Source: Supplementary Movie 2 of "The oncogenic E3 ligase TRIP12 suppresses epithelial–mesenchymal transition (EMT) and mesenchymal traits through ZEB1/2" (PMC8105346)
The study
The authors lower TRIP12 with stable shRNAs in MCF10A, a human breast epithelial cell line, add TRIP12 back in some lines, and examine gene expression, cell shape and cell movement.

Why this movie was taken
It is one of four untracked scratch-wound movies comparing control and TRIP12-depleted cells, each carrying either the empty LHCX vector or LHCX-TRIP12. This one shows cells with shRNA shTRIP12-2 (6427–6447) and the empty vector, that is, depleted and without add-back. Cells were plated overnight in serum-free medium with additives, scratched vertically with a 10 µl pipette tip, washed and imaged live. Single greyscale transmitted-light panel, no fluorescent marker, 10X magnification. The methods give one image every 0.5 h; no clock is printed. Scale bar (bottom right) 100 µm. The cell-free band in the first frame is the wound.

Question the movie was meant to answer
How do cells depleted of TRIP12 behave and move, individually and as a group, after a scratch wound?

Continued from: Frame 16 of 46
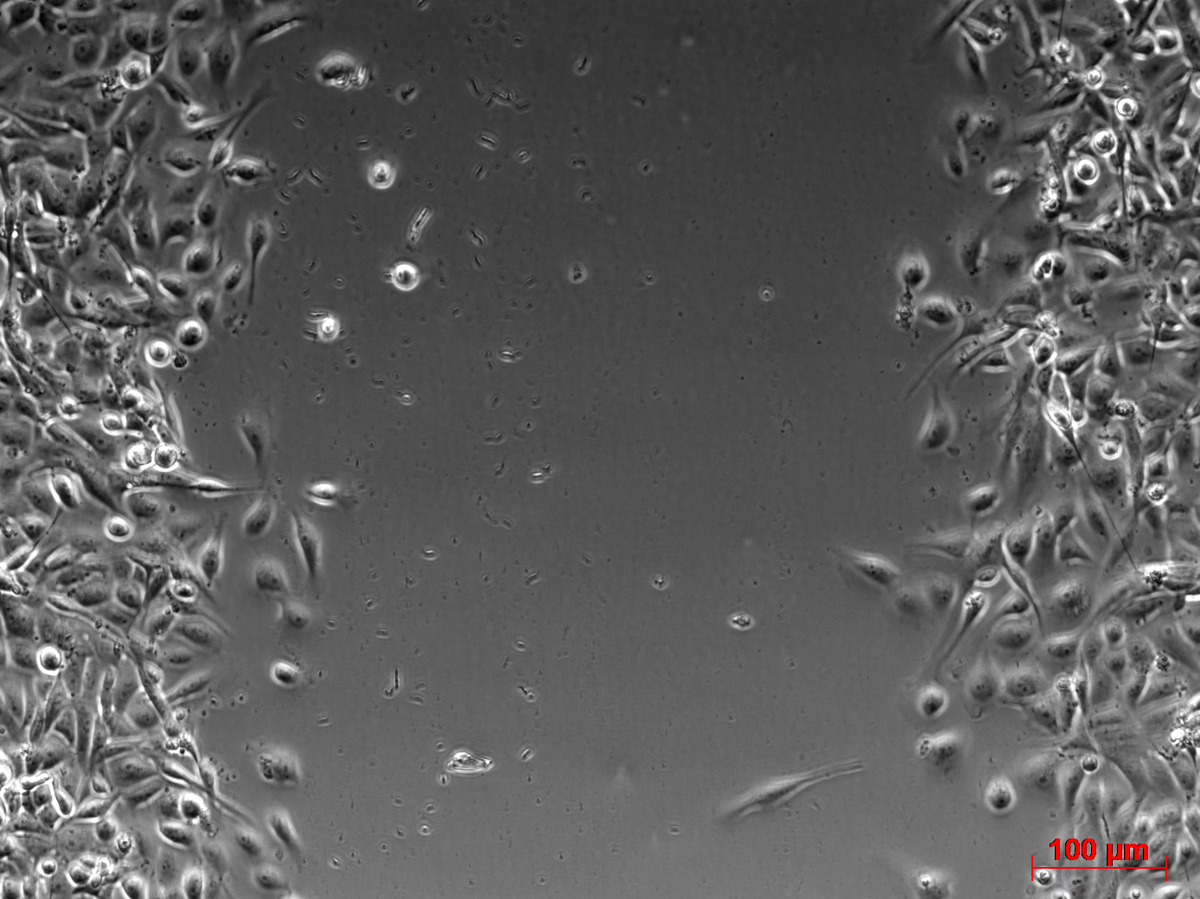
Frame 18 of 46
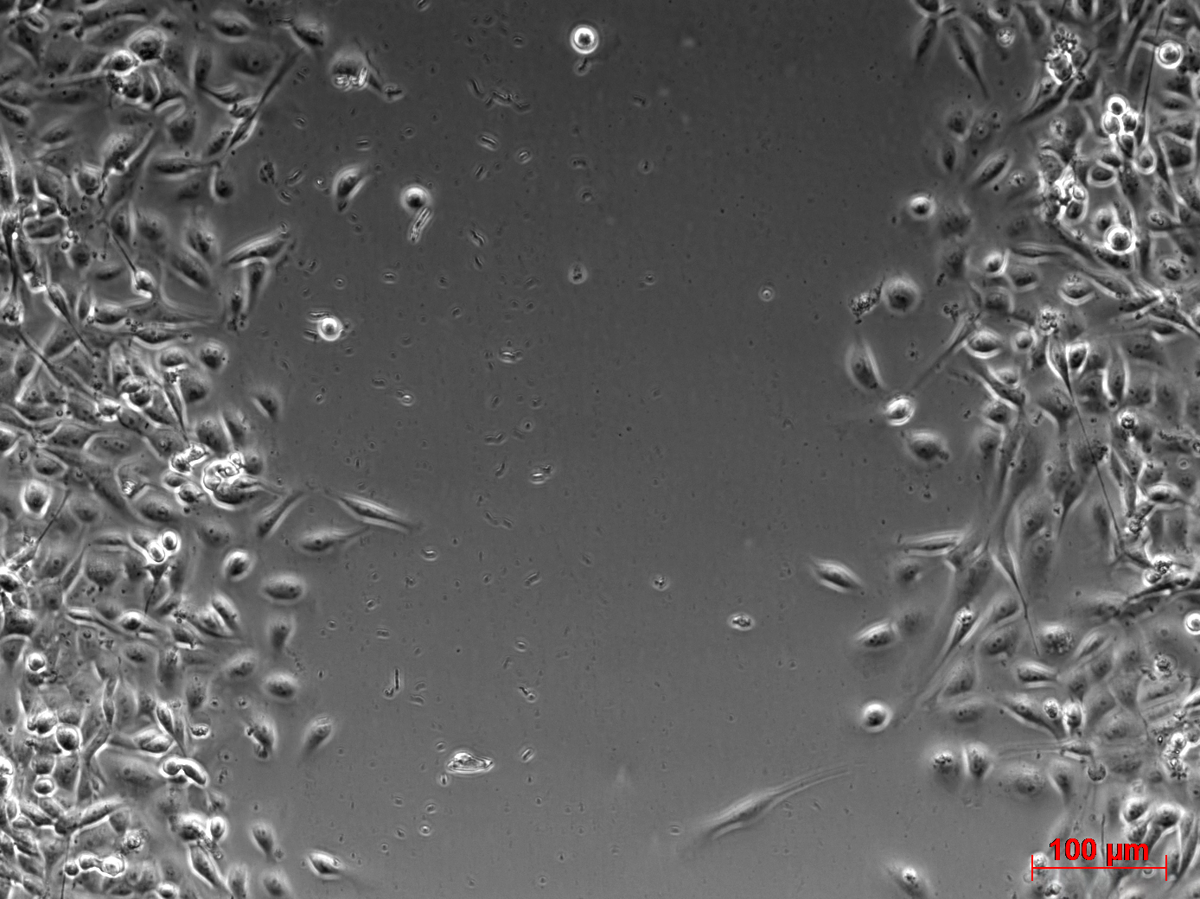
The depleted cells keep leaving the margin singly, some spread and some rounded. The refractile cell that pulled off the strand flattens into a thin spindle and its body moves about 35–40 µm into the wound, so detachment was survivable and it rebuilt adhesions alone. Another cell leaves the same margin and travels about 50 µm per half hour while staying spread, which fits active crawling.

The bright spheres do not share a motion. One travels about 80 µm and then roughly 100 µm in successive half hours without visibly flattening. A second first moves nearly as far, then turns back about 25 µm, while a third stays put. A common flow would carry them together, so drift alone fits poorly; rolling on weak adhesions and fast, rounded crawling both remain possible. They are not yet secure evidence of closure.

Behind the freed spindle, the strand is lost as a refractile, lobed cluster moves to its base; blebbing or cell death is possible. Opposite, a pair lines up end to end toward the gap, but half an hour later cells there are separate and one lies along the margin. The lone leader creeps forward about 15–20 µm with its rear still extended.

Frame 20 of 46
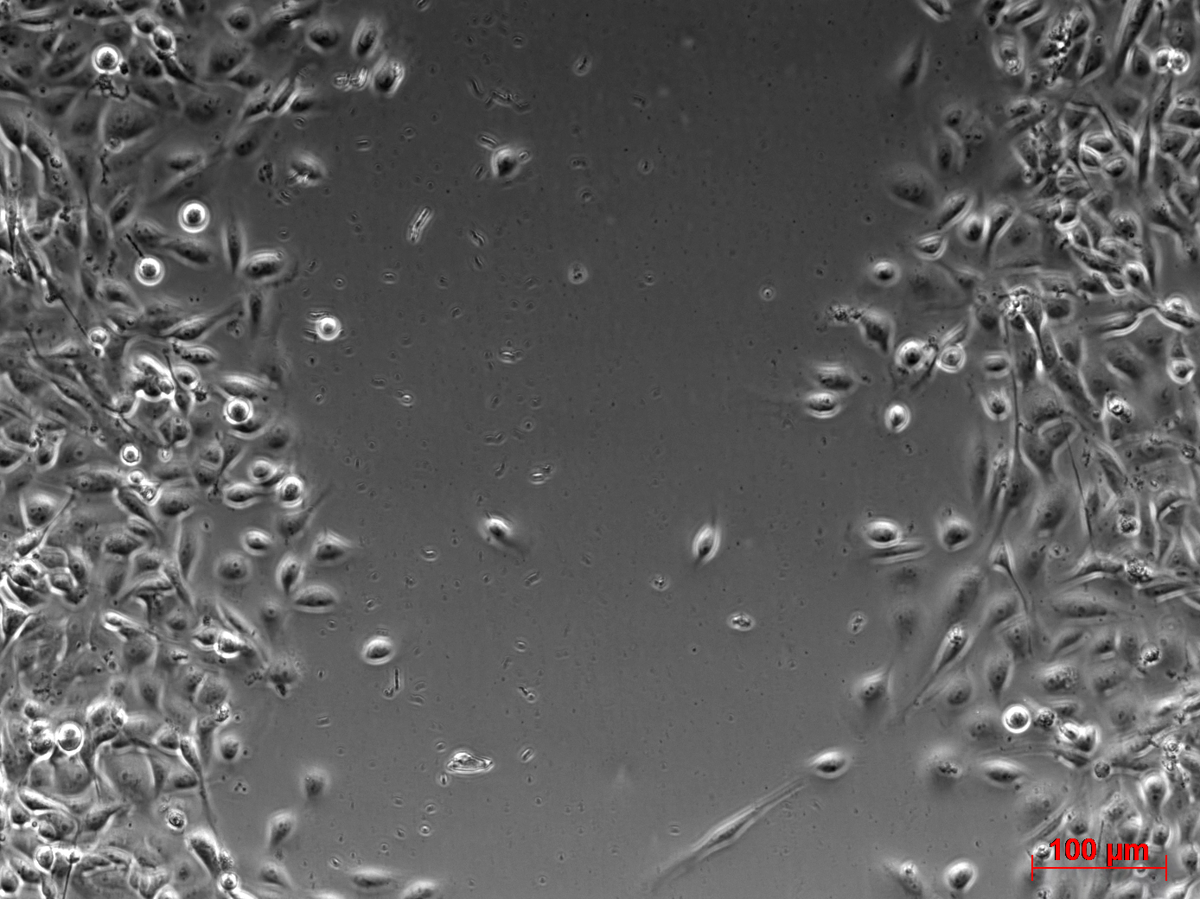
The depleted cells now open the wound to fast solo runners, and the two margins exchange scouts rather than converge. From one side, the strand-derived spindle covers about 90 µm in the hour; opposite, a compact spindle covers almost 100 µm. Each runs without followers, so two opposing runners come within about 150 µm while most of the edge behind them barely advances. Such persistence without neighbours probably reflects stable internal Rac/Rho polarity, with weak adhesion allowing quick rear release.

The sphere that had reversed is most likely now a spread cell, which moves about 75 µm further into the gap, so that sphere was viable. The faster sphere slows to about 25 µm in half an hour as it reaches the field edge, then is gone; its fate is unknown.

The lone leader, still stretched, creeps only about 20 µm, and a rounded cell from its margin reaches its trailing process. Whether they adhere is unclear.

Elsewhere, a cell sends a long thin process into the gap. Half an hour later its body has crawled about 25 µm in that direction and the process is fainter, so this protrusion probably led the cell rather than failed. A bright sphere near a margin strand is replaced by two round cells, leaving division or cell arrival open.

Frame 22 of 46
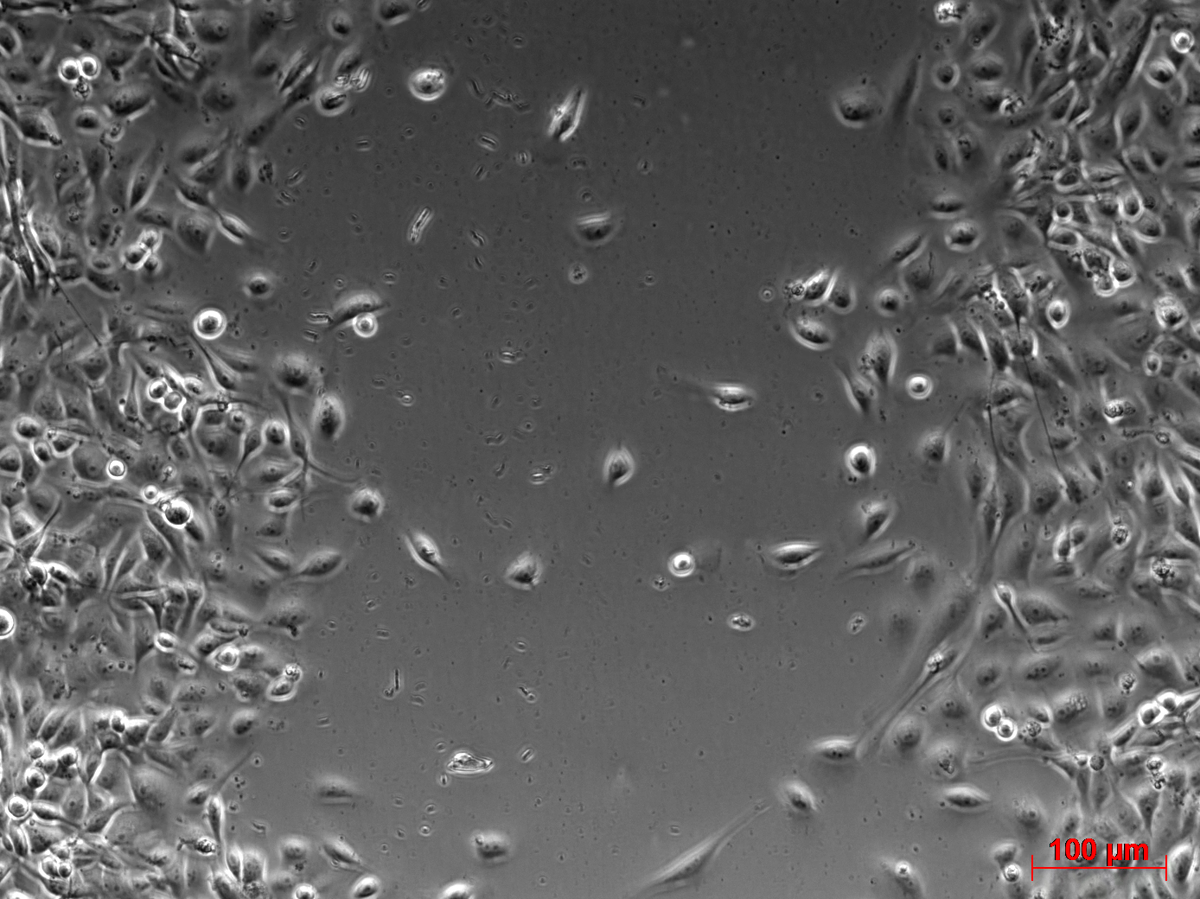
The depleted cells now fill the wound by scattering singly, and division in the flanks adds cells behind them. The round cell that left one margin crawls about 55–65 µm in each half hour while changing little in shape, so it sustains its polarity without neighbours. The two opposing runners pass each other and continue outward with no lasting contact. One of them probably rounds up about 75 µm farther on, which could be mitotic rounding or loosened adhesion.

A sphere appears close to where the fast one left the field, and half an hour later it is a spindle about 45 µm deeper in the view. If it is the same cell, it was alive and able to re-adhere, and drifting debris is the weaker reading.

Within and beside the flanks, several smooth spheres become two-lobed or paired, strong evidence that many refractile cells are mitotic rather than dying. Proliferation could therefore contribute to closure.

Some cells still align: on one margin, elongated cells form a long oblique cord, and a cell advances roughly 50 µm to near its tip. The lone leader's rear shortens about 30 µm as its front creeps. The cell at its tail keeps close behind, suggesting following or a loose tether.

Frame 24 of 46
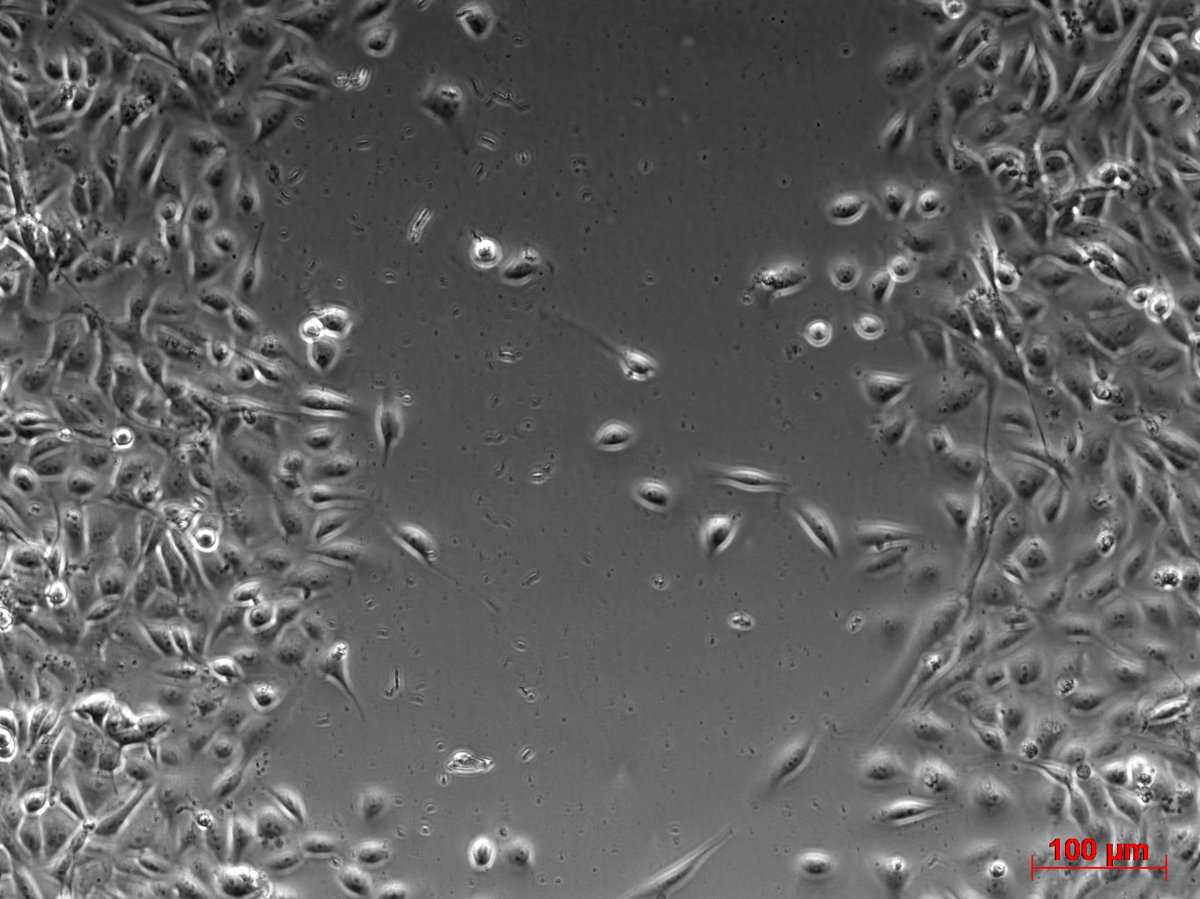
The depleted cells now show some short-range order: along one margin, about half a dozen neighbours lie side by side with their long axes pointing into the wound. This could reflect crowding and a shared free edge rather than strong junctions, since gaps remain between them and the front fills in more than it advances.

Ahead of them, cells still act alone. A bright sphere flattens into a spindle lying along the margin, so rounding was again reversible. Nearby, another cell lengthens its leading process to roughly 80 µm while its body stays put, so protrusion alone does not move the cell. Farther out, the solo cell that earlier led with a long thin process does so again. Its body crawls about 45 µm and then 30 µm, and the process reaches roughly 75–85 µm ahead along its path. The two cells differ in whether the body follows, probably because front adhesions take load in one and not in the other.

Opposite, several compact cells lie separately beyond the edge, some probably rounding. The lone leader withdraws its rear another 30 µm, but its supposed follower falls behind, so any tether I suggested was transient.

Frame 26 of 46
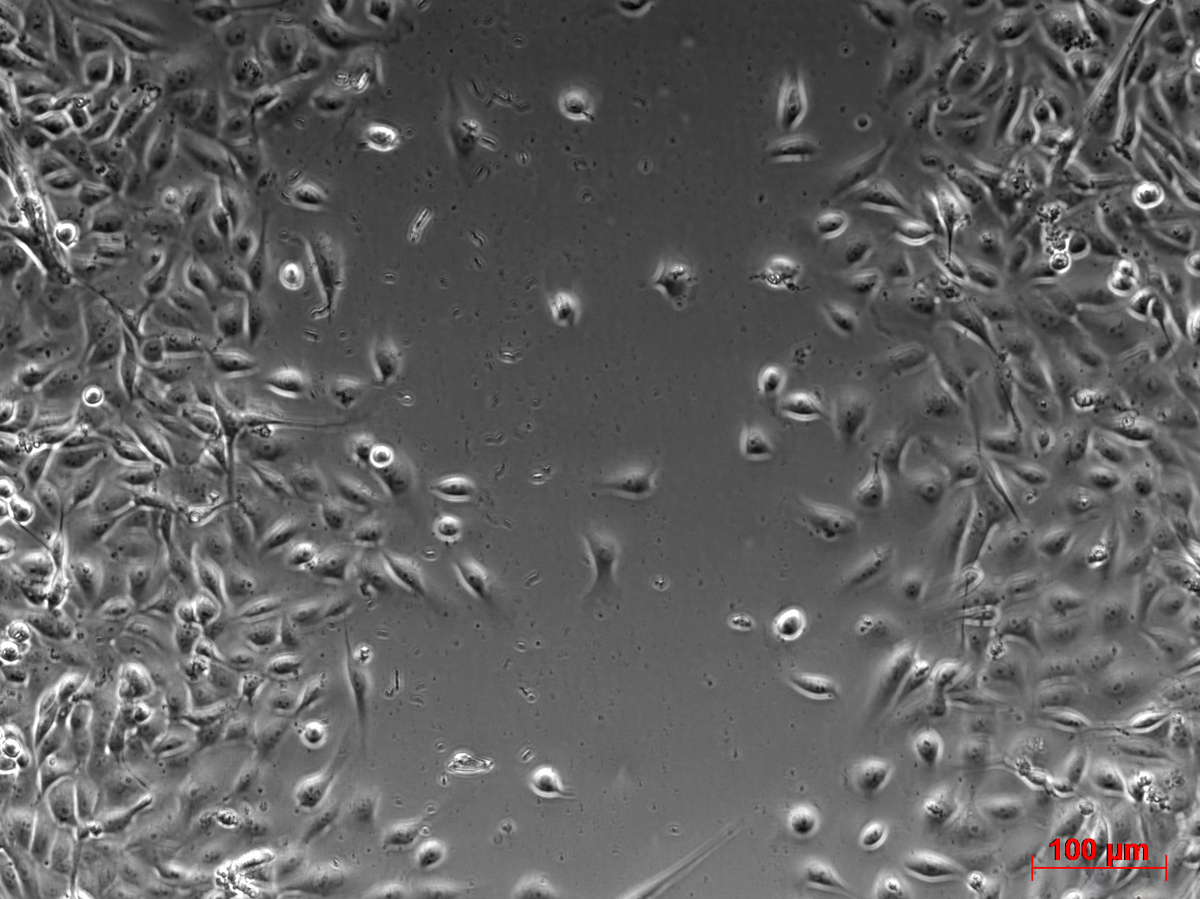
The depleted cells briefly advance their front and lose its order doing so. The side-by-side cells I described as aligned move roughly 40 µm into the wound in the first half hour, then spread apart with mixed orientations and open substrate between them. Their alignment was therefore transient, as expected if crowding at a free edge set it rather than durable junctions. Behind them, a star-shaped cell holds a process about 100 µm long while neighbours shift around it, so adhesion strength varies from cell to cell.

The cell with the 80 µm leading process has compacted half an hour later, its process lost and its body only about 15 µm farther on: the protrusion probably failed to anchor firmly enough to pull it forward.

Opposite, two spheres beyond the edge are replaced by spread cells, probably the same ones reattaching, while a spindle travels about 50 µm along the margin. In mid-wound, compact cells give way to broader ones with trailing tails, still without lasting contacts; crossing paths leave individual identities uncertain.

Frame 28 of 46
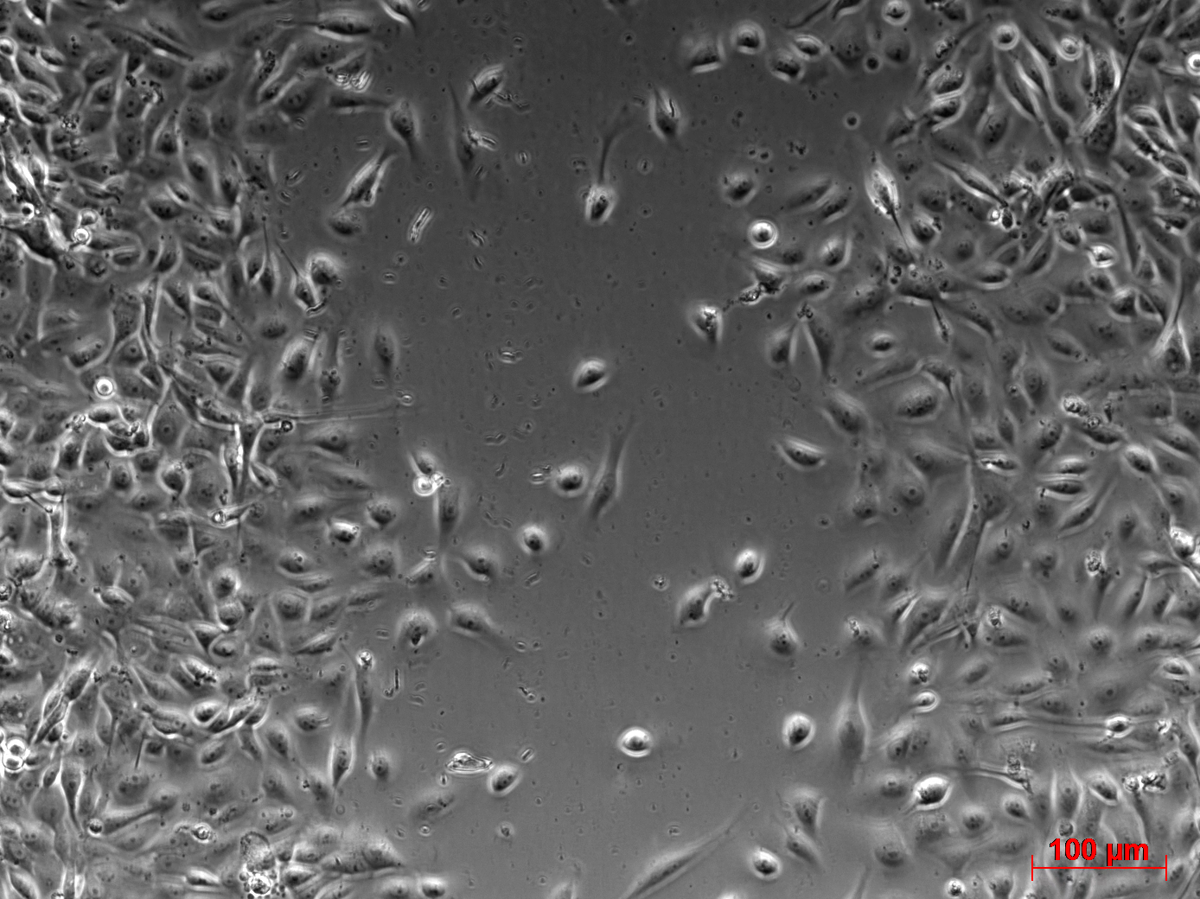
The depleted cells keep closing the gap by individual crawling, and the margins creep only modestly behind them. A compact cell low in the wound moves roughly 35–40 µm in each half hour along much the same heading, so its front–rear polarity lasts without neighbours. Higher up, the solo cell that leads with a long process has turned to travel along the gap rather than across it. Its body covers about 35–45 µm per half hour, and a new process some 60 µm long again extends ahead of it. It can therefore re-aim its polarity in open space, with no neighbour or margin to guide it.

Contacts are again brief. Three compact cells beyond one margin give way to thin spindles around an open patch, which neighbours partly refill half an hour later. Opposite, a bright sphere shifts about 30 µm alongside a moving edge spindle, as if towed; it may be a loosely attached or dying cell.

The 100 µm process I took as firm adhesion now looks like faint, static parallel lines, so a retraction fibre or a scratch is equally possible.

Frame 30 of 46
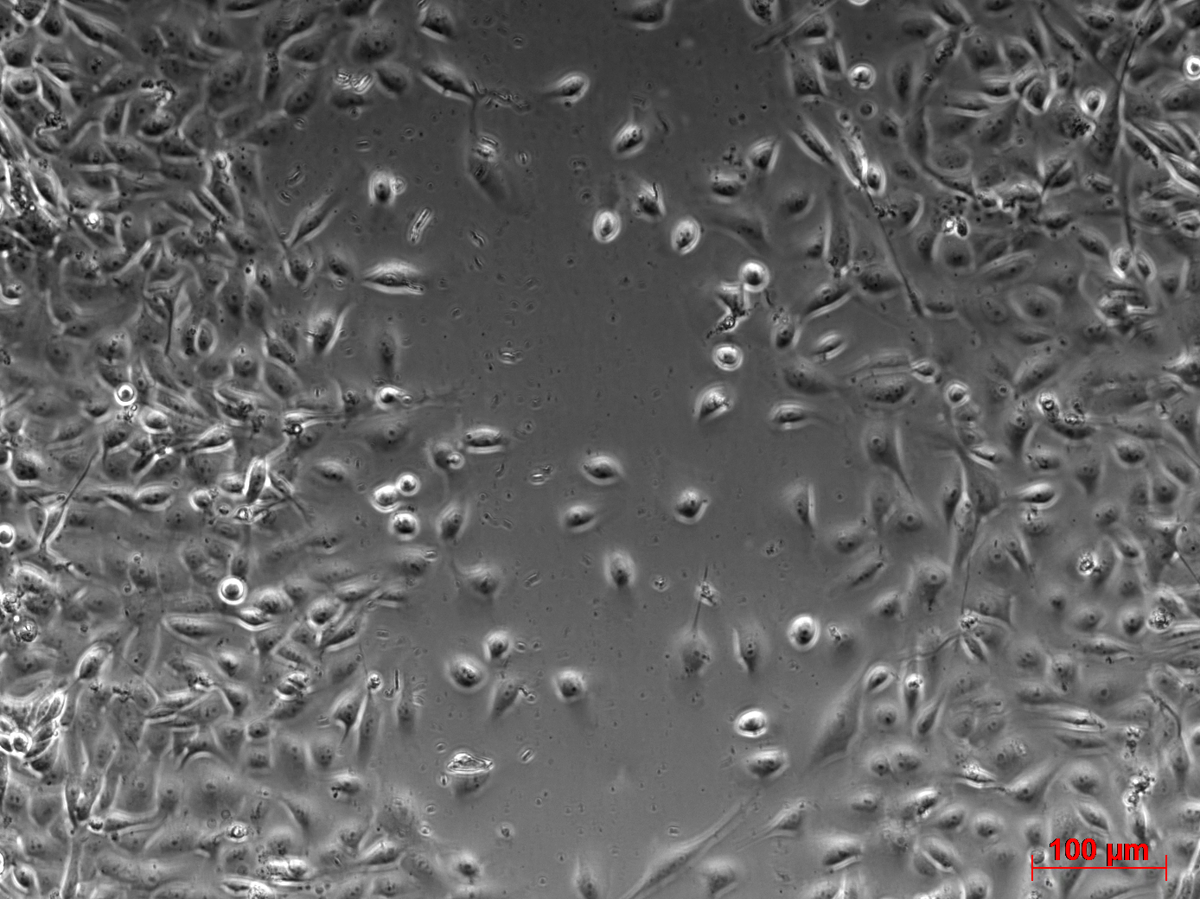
The depleted cells keep pushing into the gap one at a time, now with a clear full motility cycle. A cell beyond one margin holds a broad lamella toward mid-wound and moves about 25–30 µm. Half an hour later a compact cell, probably the same one, sits roughly 55 µm farther on, where the front had reached. Rac-driven protrusion that anchors firmly, followed by contraction and rear release, would explain this; the process lost earlier probably failed at anchoring. Another cell crawls about 35 µm from attached debris, still tethered by a fine strand, so its rear adhesion outlasts the body's advance.

Division continues: a bright sphere in one flank becomes two-lobed, then a pair of smaller, spreading cells. Another flank cell rounds into a sphere, plausibly entering mitosis. A cluster of three spheres at the margin could reflect division, gathering or detachment.

The lower wound is now more populated, but its cells remain separated by bare substrate, so filling still does not mean a sheet has formed.

